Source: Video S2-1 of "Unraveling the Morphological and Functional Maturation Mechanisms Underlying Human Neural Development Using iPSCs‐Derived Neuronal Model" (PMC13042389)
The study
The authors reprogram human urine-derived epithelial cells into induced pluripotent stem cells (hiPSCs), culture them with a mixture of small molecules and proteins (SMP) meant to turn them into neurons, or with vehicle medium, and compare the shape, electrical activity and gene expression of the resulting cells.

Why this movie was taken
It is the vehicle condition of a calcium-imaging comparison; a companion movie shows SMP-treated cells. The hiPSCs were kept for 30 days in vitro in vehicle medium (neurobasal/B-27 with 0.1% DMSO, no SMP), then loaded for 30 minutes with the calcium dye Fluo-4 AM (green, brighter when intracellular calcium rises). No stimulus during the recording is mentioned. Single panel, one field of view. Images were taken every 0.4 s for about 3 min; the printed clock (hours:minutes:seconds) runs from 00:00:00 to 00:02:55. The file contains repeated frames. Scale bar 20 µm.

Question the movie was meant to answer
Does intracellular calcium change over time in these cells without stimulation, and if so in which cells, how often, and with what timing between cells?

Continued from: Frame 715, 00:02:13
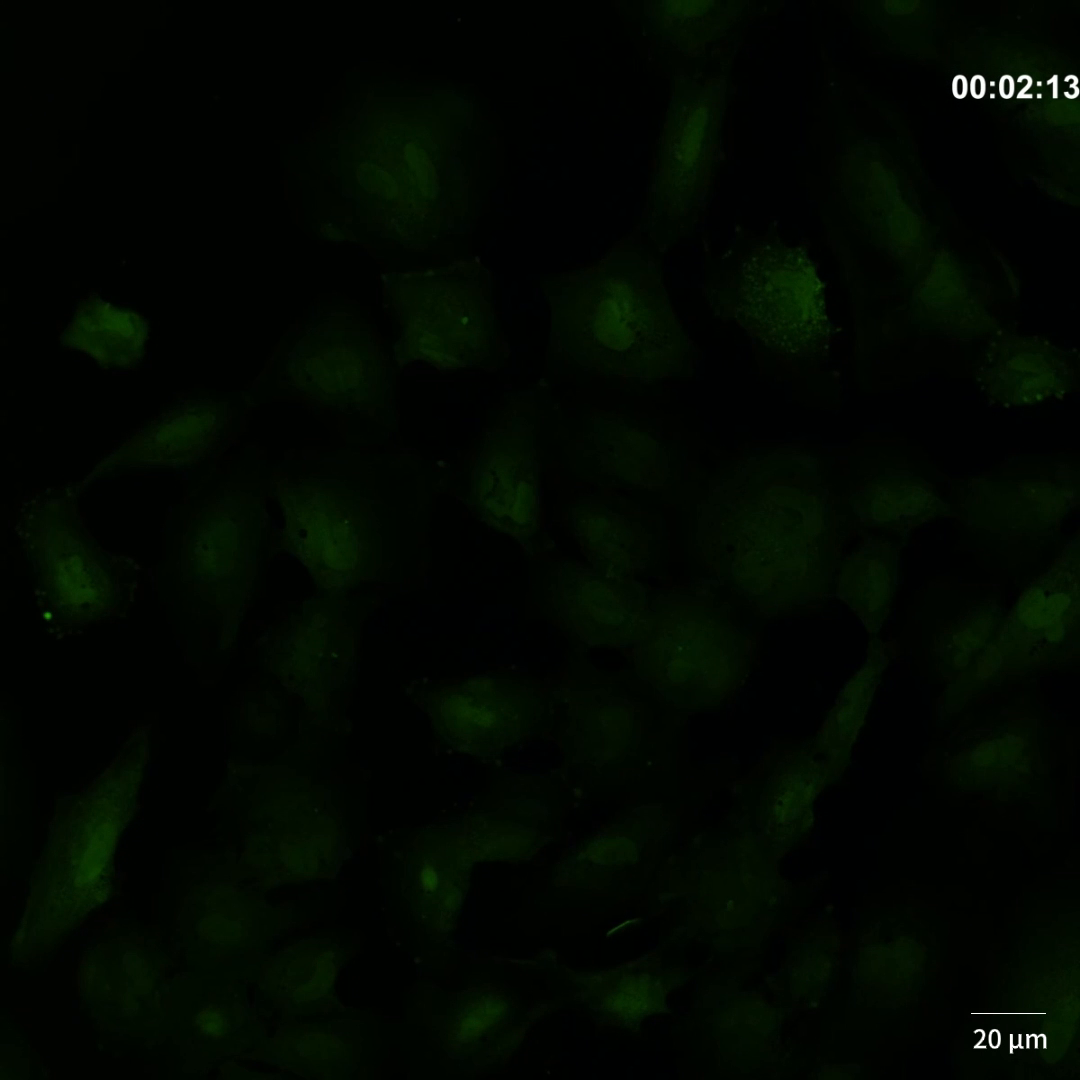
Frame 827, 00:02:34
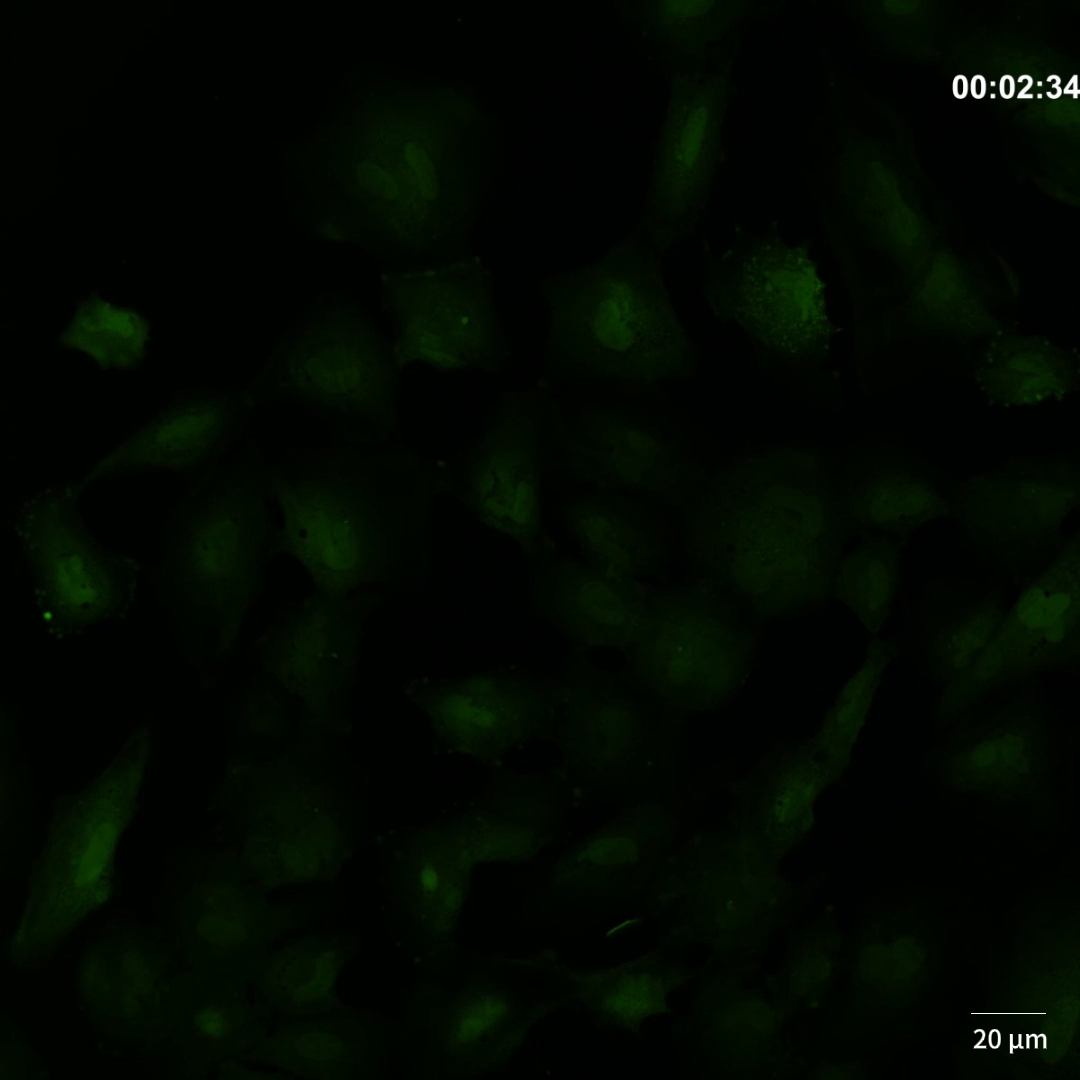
No cell shows a quick calcium transient through 154 s, and touching neighbours share no signal. Cell outlines and contacts hold, so nothing suggests contraction or injury.

The level is not quite steady, however. The small compact cell at upper left gains about another 10%, the left-edge cell and the long spindle at lower left about 5%, while cells nearer the middle and lower right change little. A cell left of centre with a bright nucleus climbs several percent further to about 00:02:30. Leak slightly outpacing the pumps could do this cell by cell. Nuclear margins are sharpening in many cells meanwhile, so a slow change in focus probably contributes most, and a single non-ratiometric dye cannot separate the two.

The quiet also has a limit set by the experiment. No stimulus such as high potassium or ionophore is shown, so the movie cannot tell whether these cells lack excitable channels, have them but stay below threshold, or hold dye that responds poorly.

The spot on the left-edge cell remains confined and keeps fading slowly.

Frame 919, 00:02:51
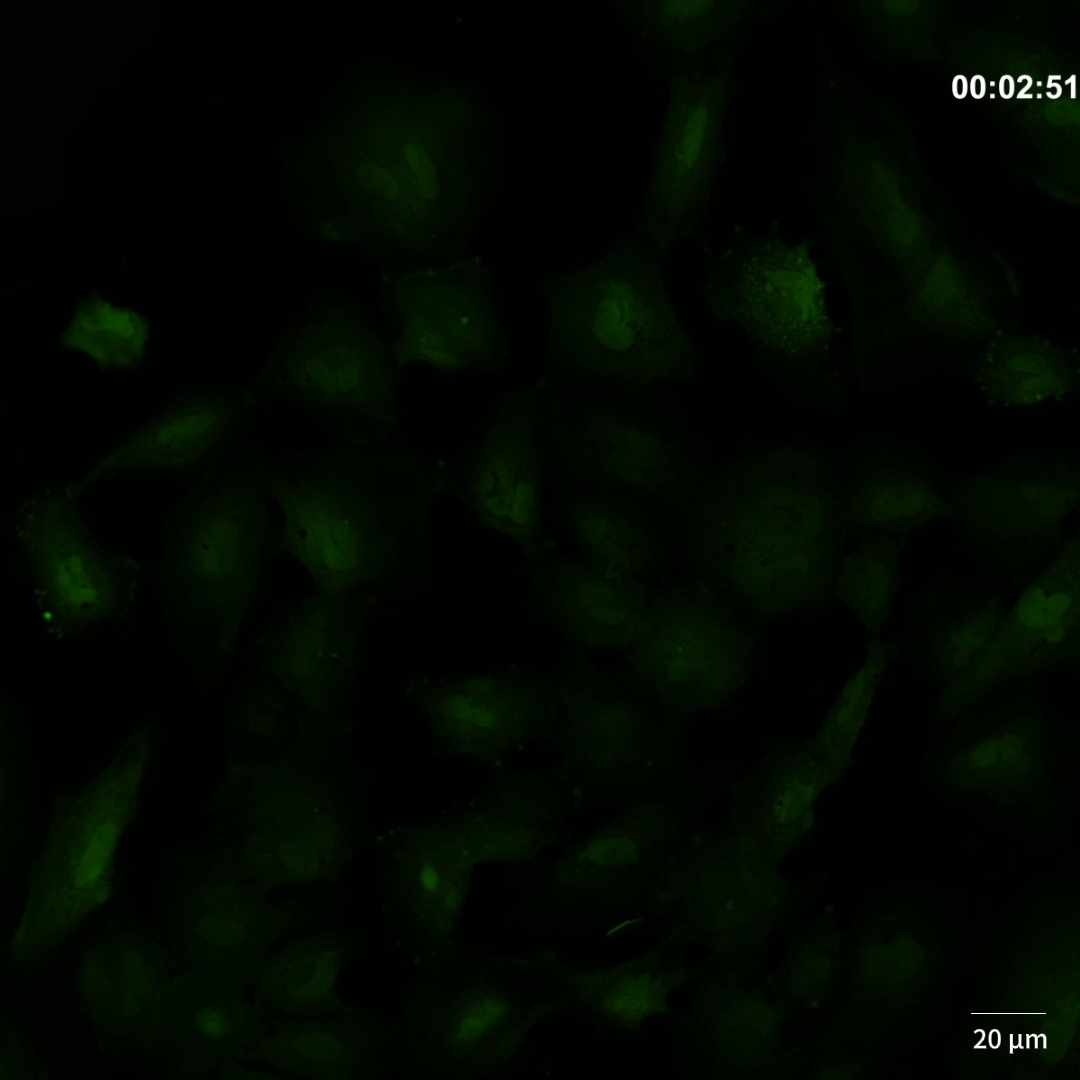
The cells reach 171 s without a further quick transient, but not quite as they began. About a third now stand more than 10% above their starting signal, the small compact cell at upper left by about 40%, while others match or fall below theirs. The spiky cell's core also brightens by nearly a tenth as its surface puncta remain faint. Because the cell-free background is unchanged, brighter illumination alone does not explain this; gradual focal change is likeliest, with slow calcium accumulation or dye redistribution possible in the cells that gain most. The cell left of centre that had risen to about 00:02:30 sinks back a little, which may be a genuine slow calcium hump.

Death is an unlikely reason for the scarcity of signals. Fluo-4 AM must be cut by esterases inside the cell before it can report calcium, and leaky membranes would let the freed dye escape. These cells still hold their dye, outlines and contacts, so most are probably intact. Their sparse activity fits their non-neuronal form, but does not prove that they lack excitable channels.

The spot on the left-edge cell stays confined and fades slightly.

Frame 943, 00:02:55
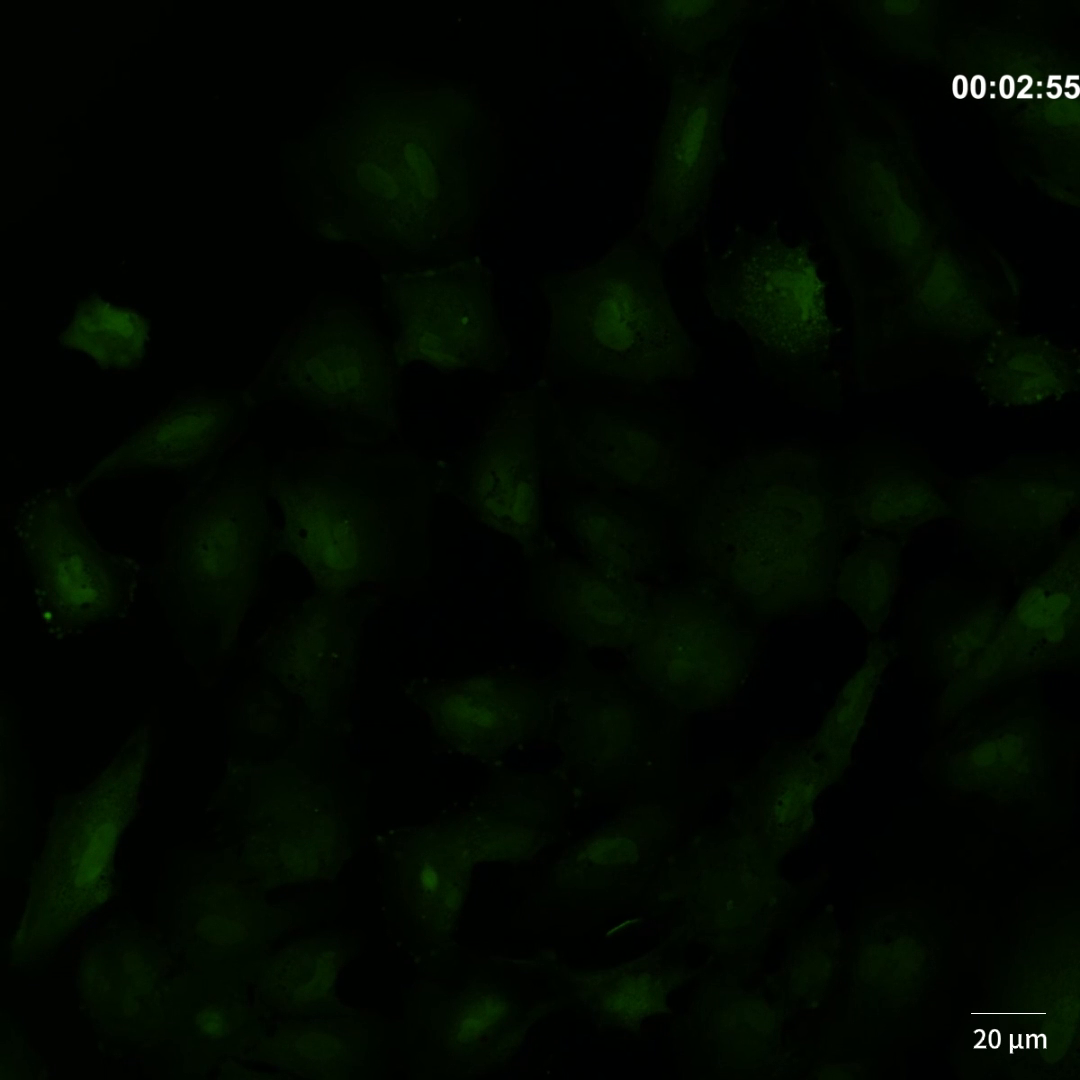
One new local calcium rise appears just before the recording stops. At about 00:02:54, at the narrow border between the teardrop cell and the oval cell above it, a small focus brightens by about 15% and fans out slightly over the last second. Its start at one point and its spread resemble local store release, although which of the two cells owns it is unclear. The recording ends before it could recover, so a vesicle or membrane fold coming into view remains possible.

All the other cells hold their level. In neurons, a burst of firing usually leaves a Fluo-4 signal in the cell body that takes about a second or more to decay, so a clear burst in these four seconds should have shown. None does, and no signal crosses the sheet, although single weak spikes could still be missed.

The remaining puncta of the compact, spiky-edged cell hold their places and brightness. Repeated calcium puffs would probably switch on and off separately, so dye held in organelles or at the cell surface remains the better explanation. The spot on the left-edge cell is likewise unchanged.

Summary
Resting cells keep cytosolic calcium low because pumps balance leak and store release. In this movie most of the flat, polygonal and spindle-shaped hiPSC descendants stay near rest, but a few release or admit calcium locally. The teardrop-shaped cell in the right half rises by about 40% near 00:00:36 and mostly recovers by 00:00:44. The broad cell at the upper right corner gives the clearest event: at 00:01:24 a focus doubles its Fluo-4 signal within a second, widens from about 3 to 6 µm, drops by half within about two seconds and is gone by 00:01:34. Weaker candidates are the oval cell above the teardrop cell (00:00:59), a dim oval cell left of the large round cell (00:01:39) and the border between teardrop and oval cells (00:02:54, cut off by the end). No event spreads across the sheet.

A spot on the left-edge cell fades until 00:00:31, brightens fourfold by 00:00:57 and then slowly fades, without a matching transient in the cell. Most cells dim by a few percent early; from about 00:01:06 many brighten slowly, and by the end about a third stand more than 10% above their start. Nuclear margins and rim dots sharpen as the spiky cell's puncta weaken, so focal change is the likeliest main cause, although slow calcium accumulation or dye redistribution may add to it.

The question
Intracellular calcium does change without stimulation, but rarely and locally: two clear transients and three weaker candidates among roughly 50 cells in about 3 min. None clearly repeats in the same cell, so no frequency per cell can be given, and I find no synchrony; the events are separated by about 15 s or more. Their focal onset and spread fit store release better than neuronal firing, but no blocker tests this. By contrast, the companion recording of SMP-treated cells shows brief rises in many cell bodies, with about a third exceeding 10% by a measure that only one of 49 cells here exceeds. The two fields differ in cell form, brightness and image quality, so this is a comparison of two recordings, not a rate. The picture is held still from about 00:01:48 to 00:02:00 and coarse until about 00:02:10, so small events there would be missed. Without a stimulus, the sparse activity does not prove the cells inexcitable.

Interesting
1. Three of the five events lie in or between the teardrop cell and the oval cell above it. They may share a local signal such as released ATP, or this may be chance, which so few events cannot exclude. ATP-degrading apyrase, gap-junction blockers and store depletion with thapsigargin would separate the possibilities.

2. The slow late rise is uneven: about 40% in the small compact cell at upper left and about 30% in the left-edge cell and the long spindle at lower left, against almost none in many cells of the centre and lower right. In the left-edge and spindle cells nucleus and cytoplasm gain nearly equally. Focus is my favoured cause, with moderate confidence; a ratiometric indicator or a calcium-insensitive dye with Z-stacks would test it.

3. The large, spread cell at upper left appears to contain two oval nuclei, visible faintly from the start and sharply by 00:02:34; the polygonal cell below it comes to show two similar ovals. They may be binucleate through failed cytokinesis or fusion, or be overlapping cells. Binucleation is moderately likely; its cause is unknown. DNA and membrane-boundary staining would check this, and long-term imaging could reveal the cause.

